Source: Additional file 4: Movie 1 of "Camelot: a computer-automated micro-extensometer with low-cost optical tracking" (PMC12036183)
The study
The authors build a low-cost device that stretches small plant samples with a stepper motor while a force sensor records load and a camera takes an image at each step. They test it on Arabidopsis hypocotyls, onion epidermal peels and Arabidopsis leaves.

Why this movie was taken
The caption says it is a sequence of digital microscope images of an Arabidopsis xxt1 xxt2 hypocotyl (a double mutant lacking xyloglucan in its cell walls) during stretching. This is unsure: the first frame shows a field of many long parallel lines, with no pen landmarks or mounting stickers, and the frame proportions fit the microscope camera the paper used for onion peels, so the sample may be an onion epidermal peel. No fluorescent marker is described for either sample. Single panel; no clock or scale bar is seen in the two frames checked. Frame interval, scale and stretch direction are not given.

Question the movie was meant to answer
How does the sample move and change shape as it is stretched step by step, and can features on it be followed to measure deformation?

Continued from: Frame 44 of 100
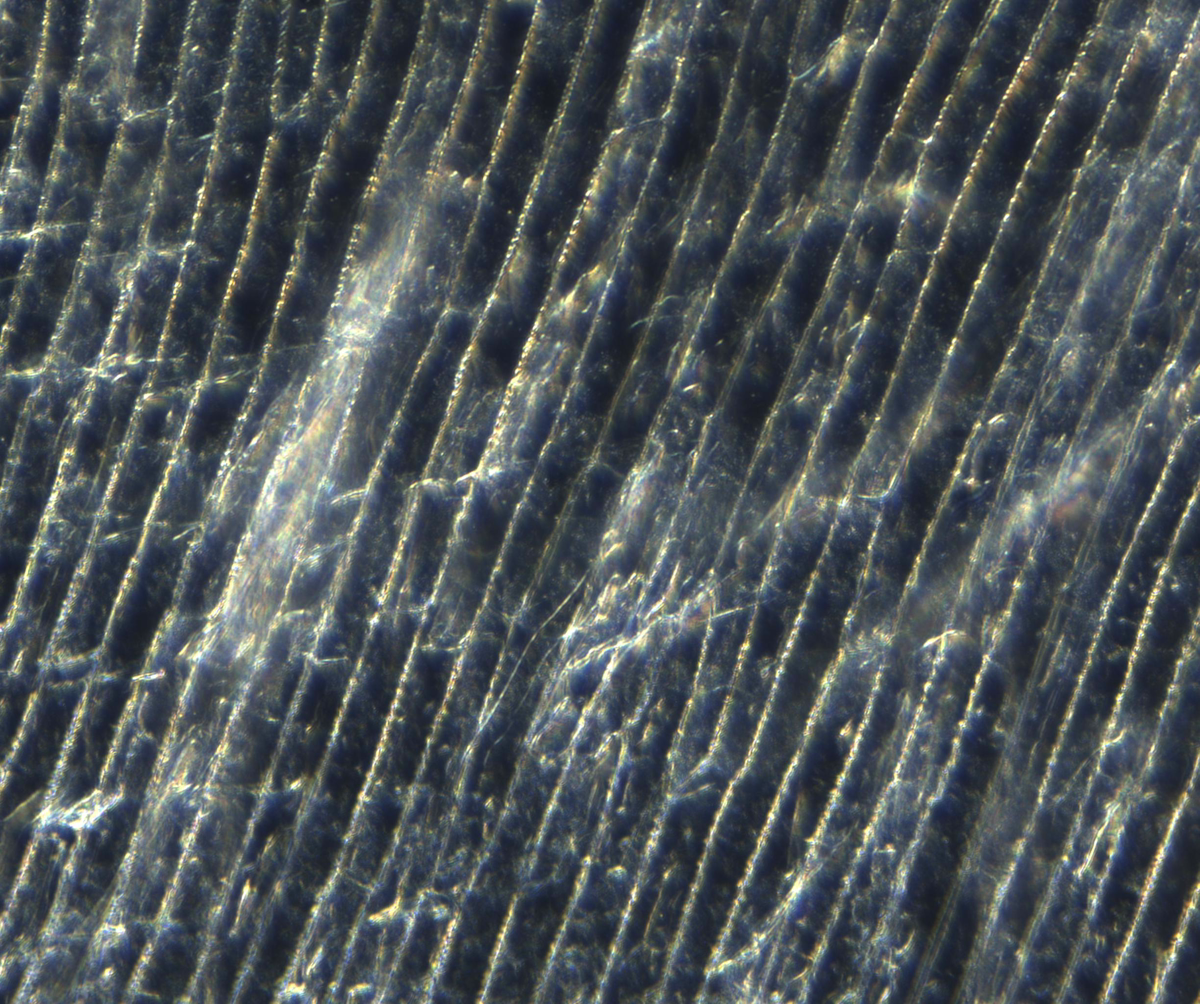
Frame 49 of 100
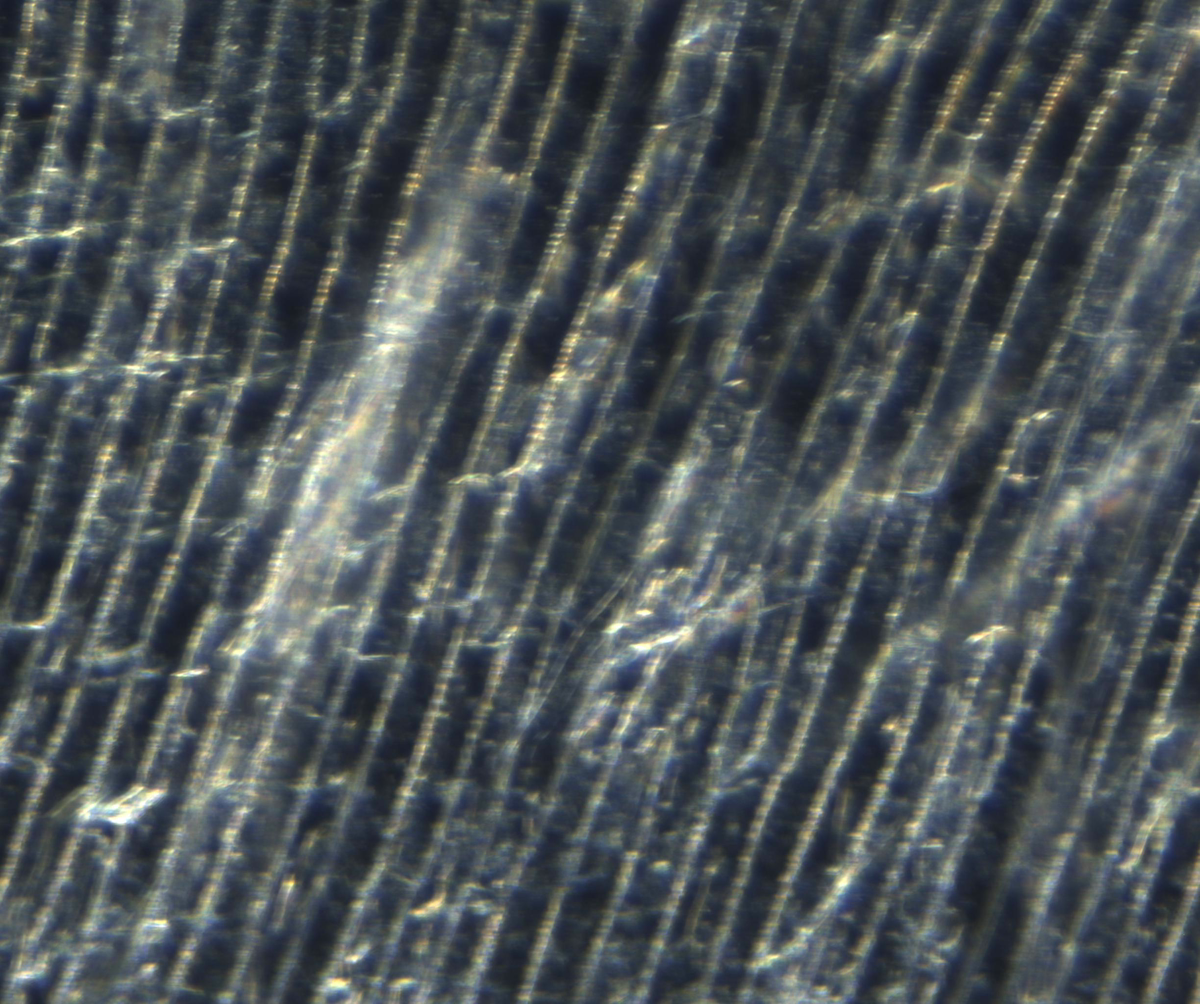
The epidermal sheet continues to widen across its cell files, and faster per step than before. End walls and torn fragments on the leading side travel about a fifth farther than those on the trailing side, for about 0.7% extra width while the sheet moves just under one cell width. The current frame is smeared along the travel axis, but the sharp frames just before it give the same trend.

The widening is becoming uneven along the files. Toward one end it is nearly twice that at the other, mainly because trailing tissue at that end is falling behind. The leading side still moves steadily, so the imposed stretch is increasingly being taken up inside this patch, and most of all near that end. The walls there could be giving way, or a weakness just out of view could be letting the trailing tissue unload; the frames don't separate these.

The mid-sheet end walls still join the same side walls in the same stepped arrangement, and no gap opens between files, so adhesion at these junctions is holding. The broad oblique folds persist, and the sheet contracts slightly along the files, by about 0.2%.

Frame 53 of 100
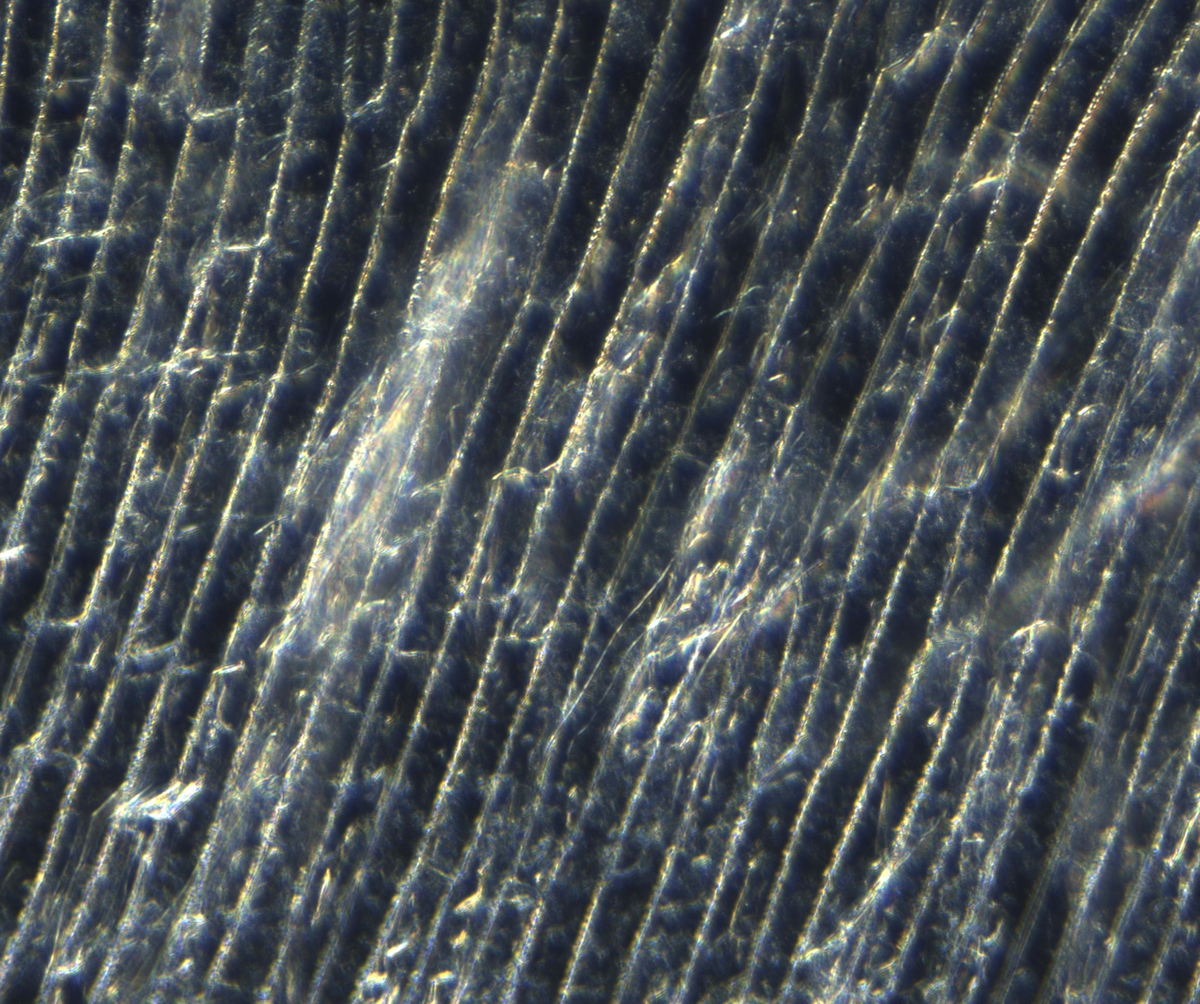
The epidermal sheet widens further across its cell files while the motor carries it less than one cell width. Trailing-side end walls and torn fragments move least, the mid-sheet stepped end walls farther, and leading-side end walls roughly a fifth farther. That is about 0.7-0.8% extra width in four frames; sharp frames after the smeared start confirm the trend, so the rate per step is still rising.

The strain keeps gathering toward one end of the files, where it is more than twice that at the other. The trailing flank there also contracts most along its files. A leading side that moves steadily beside a lagging trailing side argues against intermittent slip at the leading mounting, which would have checked the whole patch. Local weakening of the wall, or failure beginning outside the view, would explain it better.

The thin fibres beside the central torn patch stay gently curved as they ride along, so they are probably loose wall debris carrying little load. The main load probably passes through the continuous wall beneath. Neighbouring files remain joined and the oblique folds persist.

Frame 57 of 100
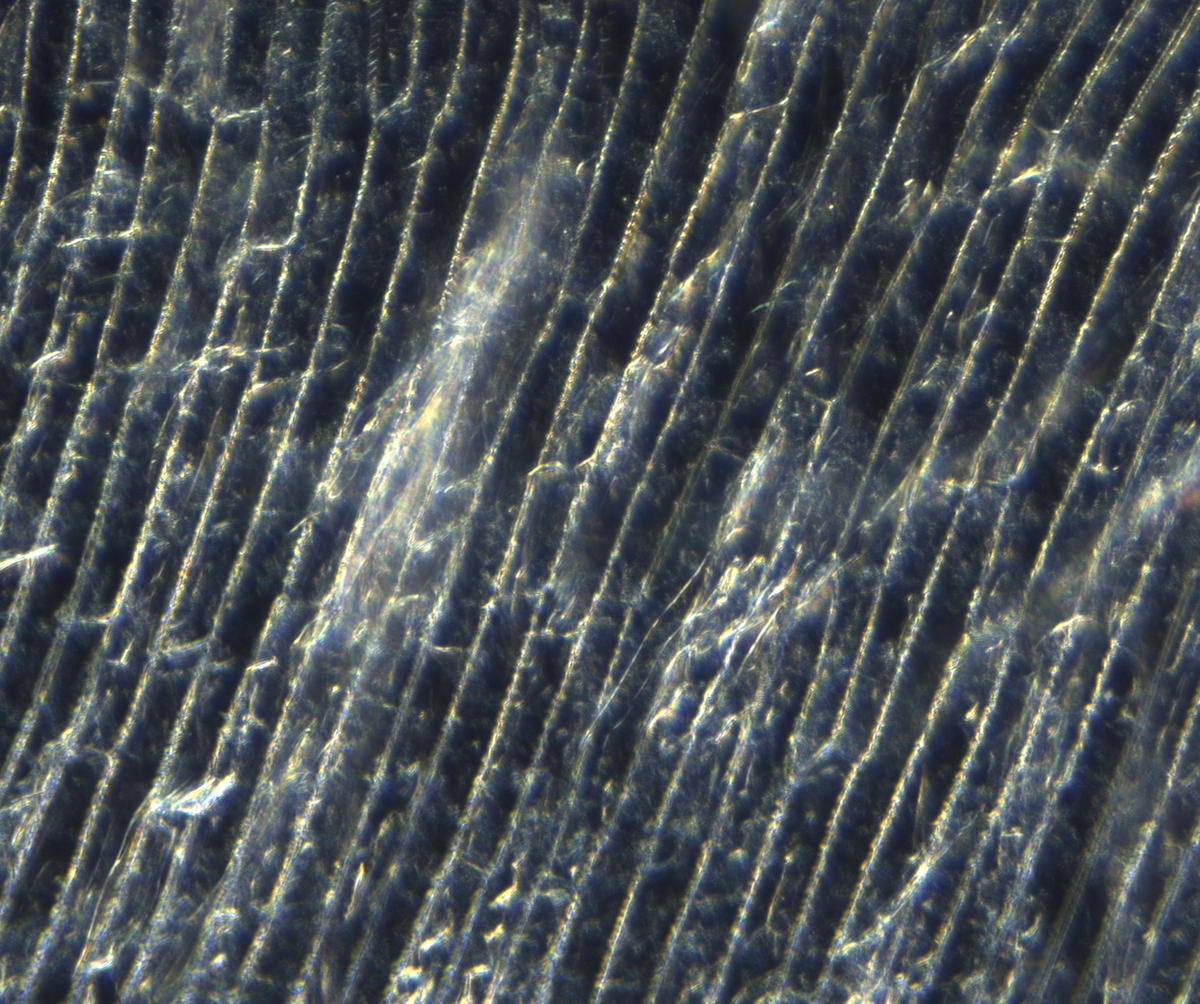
The epidermal sheet widens by about 0.9% across its cell files, and the deformation is now strongly uneven along them. While leading-side and mid-sheet landmarks travel roughly two-thirds of a cell width, the end walls and torn fragments partway along the trailing files lag by about a tenth to a fifth. End walls nearer one end of those same files lag by about a third. The patch widens by nearly 2% near that end and about 0.7% near the other.

The trailing flank also shortens along its files by about 0.8%, more than twice as much as the leading flank. Contraction sideways to the pull would do this, though buckling could add to it. The sheet turns slightly as a whole as well, as expected when trailing tissue at one end is left behind and the pull isn't square to the files. Strain measured from one row of landmarks would miss all of this.

The walls smear along the travel axis around frame 56, then the same junctions return. No gap opens between files in view and the folds persist, so neither visible cell separation nor obvious unfolding explains the gain.

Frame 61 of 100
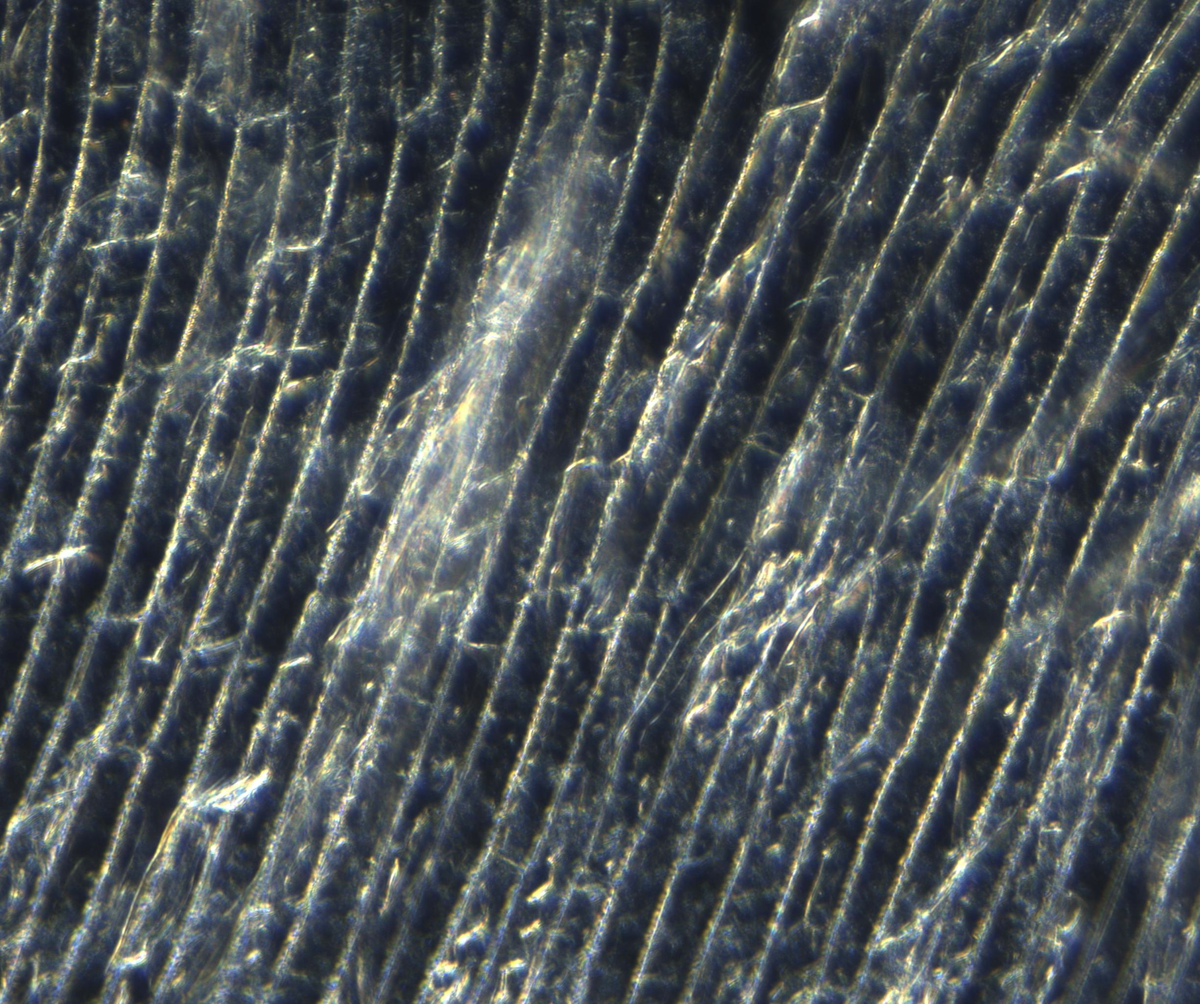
The epidermal sheet widens by roughly another 0.9% across its cell files, with the strain gathering near one end of them. Walls are sharp at both ends of the interval, so smearing is an unlikely cause. There, trailing-side landmarks lag those mid-sheet by about a third, and most of the step falls across just a few files, whose faces together stretch by about 4%. Toward the other end the gradient is gentle and shared by many cells, about 0.7%.

The unevenness along the trailing files persists undiminished. A few cells taking most of the stretch is what a locally weak wall would give, or tissue lying just ahead of a tear outside the view. No gap is clear between these files yet, so I can't choose between them.

The trailing flank shortens along its files by about 1%, roughly twice as much as the leading flank, alongside a slight turning of the whole sheet. Wider cell faces could reflect cellulose layers spreading or reorienting within the matrix, though fine wrinkles may still be opening. The broad folds remain.

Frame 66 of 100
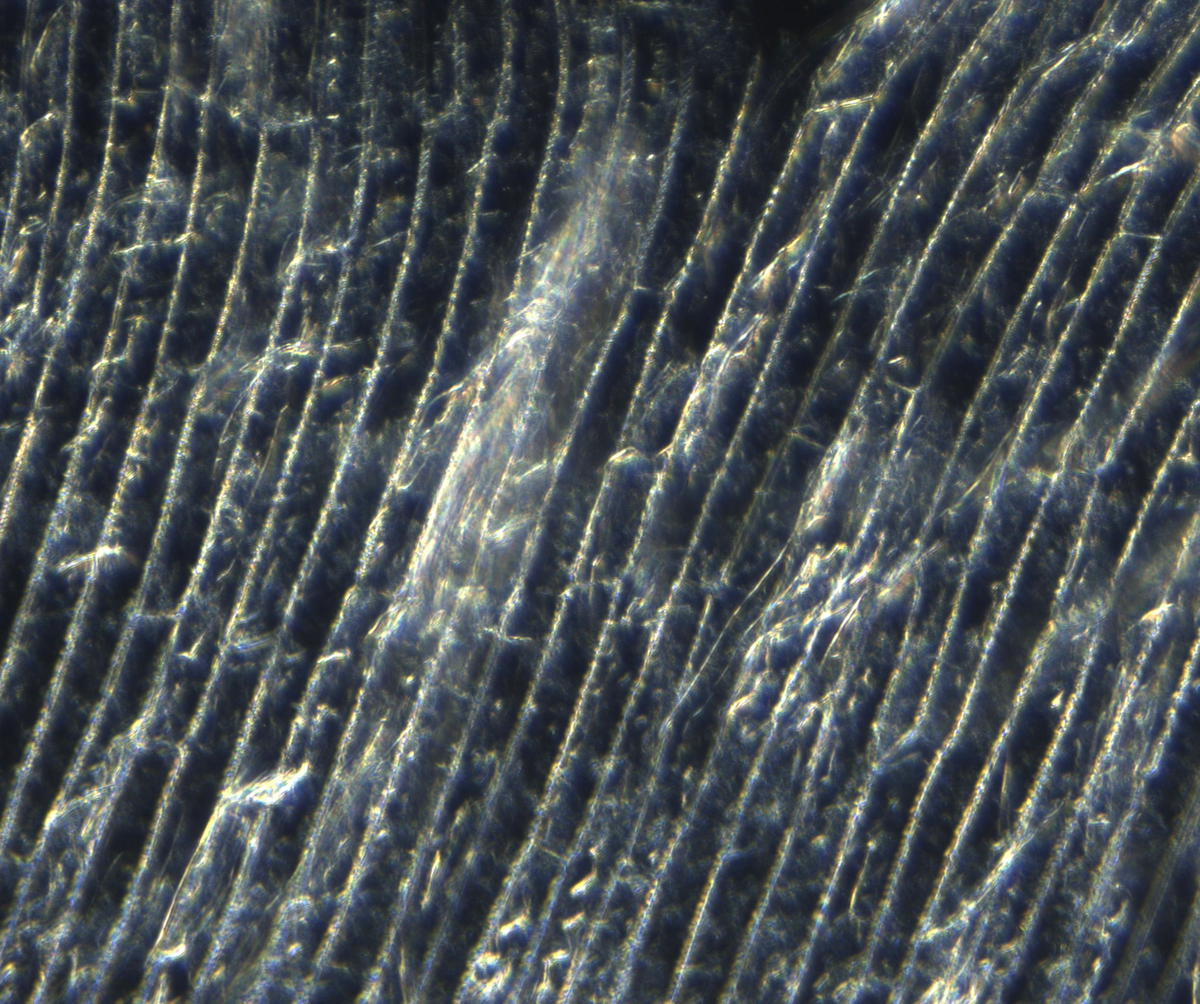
The sheet is yielding unevenly, with strain concentrating further near one end of the visible files. There, landmarks on the trailing side travel about half a cell width, while those on the leading side travel almost twice as far. Much of that difference arises across a few files beside a dark, wedge-like area that has enlarged at the field edge. Toward the opposite end, the flanks differ by only about a fifth, for about 1% extra width.

The wedge could be a tear or a gap between files opening into view, which would focus stress on the wall at its tip and explain why these files have been taking most of the strain. It could also be a fold dropping out of focus, and no torn edge is clear.

End walls near opposite ends of the files draw closer by 1-1.5% on both flanks. The contraction perpendicular to the pull has therefore grown along with the widening, although tilt could add to it. Elsewhere, neighbouring files still look joined.

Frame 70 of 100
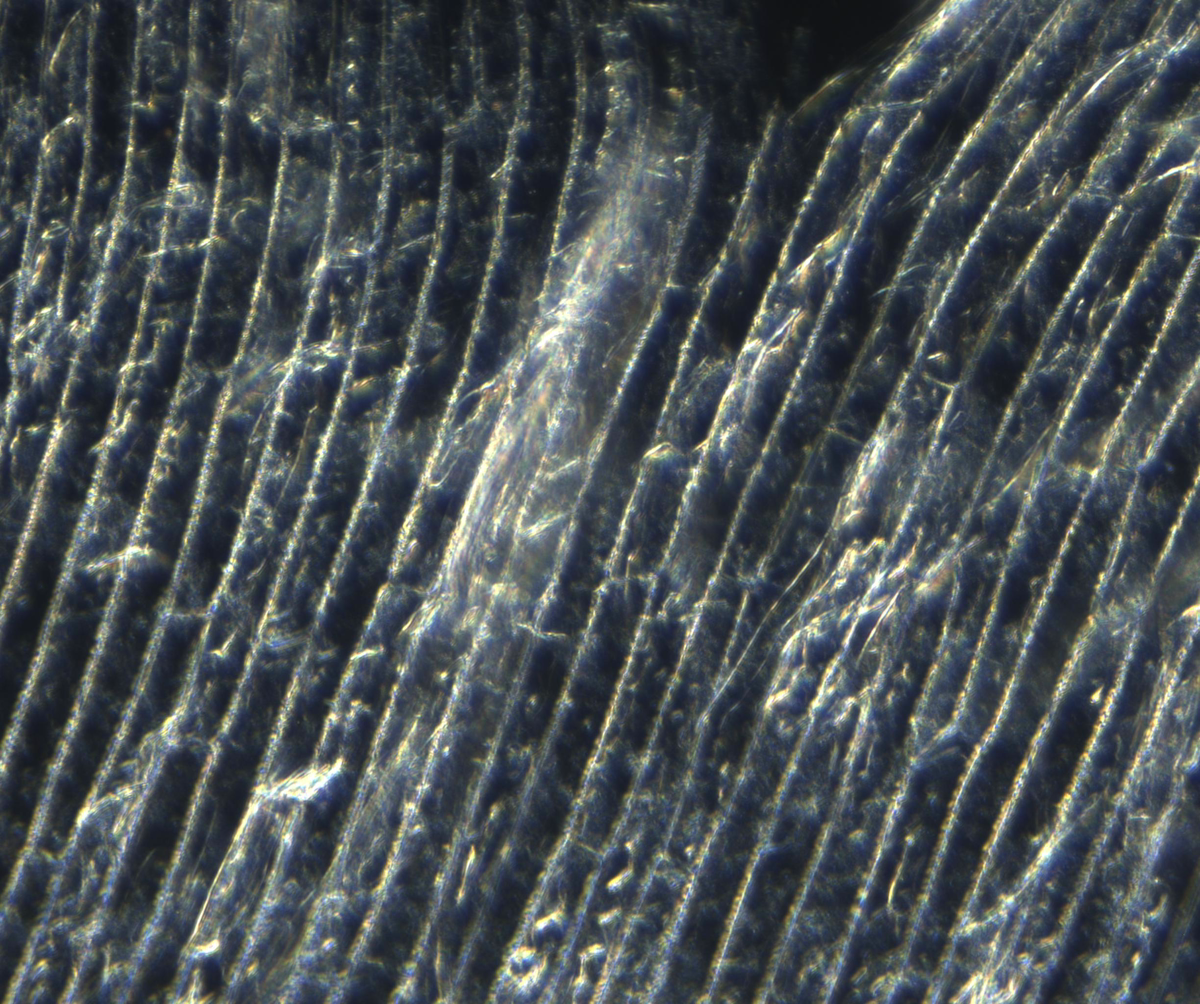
The epidermal sheet is probably tearing along its files, so the pull across them now opens a gap more than it widens cells. Beside the dark wedge at the field edge, trailing-side landmarks travel about a third of a cell width, while those on the leading side travel more than twice as far. Trailing files right beside the wedge no longer widen at all, as if they are starting to lose tension. Toward the opposite ends of the files, the flanks differ by less than a fifth, and cells there still widen by about 0.7%.

The wedge widens and deepens gradually, and side walls visible beside its tip at frame 66 are now cut short. Its leading margin looks sharper and its interior featureless, favouring a tear or an indented free edge over the defocused fold I allowed earlier. The files swing apart around it, as around an opening notch. Stress should concentrate at the tip, where either pectin-rich junctions or the cell faces could be failing; I can't tell which.

End walls near opposite ends of the files draw together by roughly another 1% on both flanks, consistent with contraction along the files, though tilt could contribute. Away from the wedge, the files remain joined.

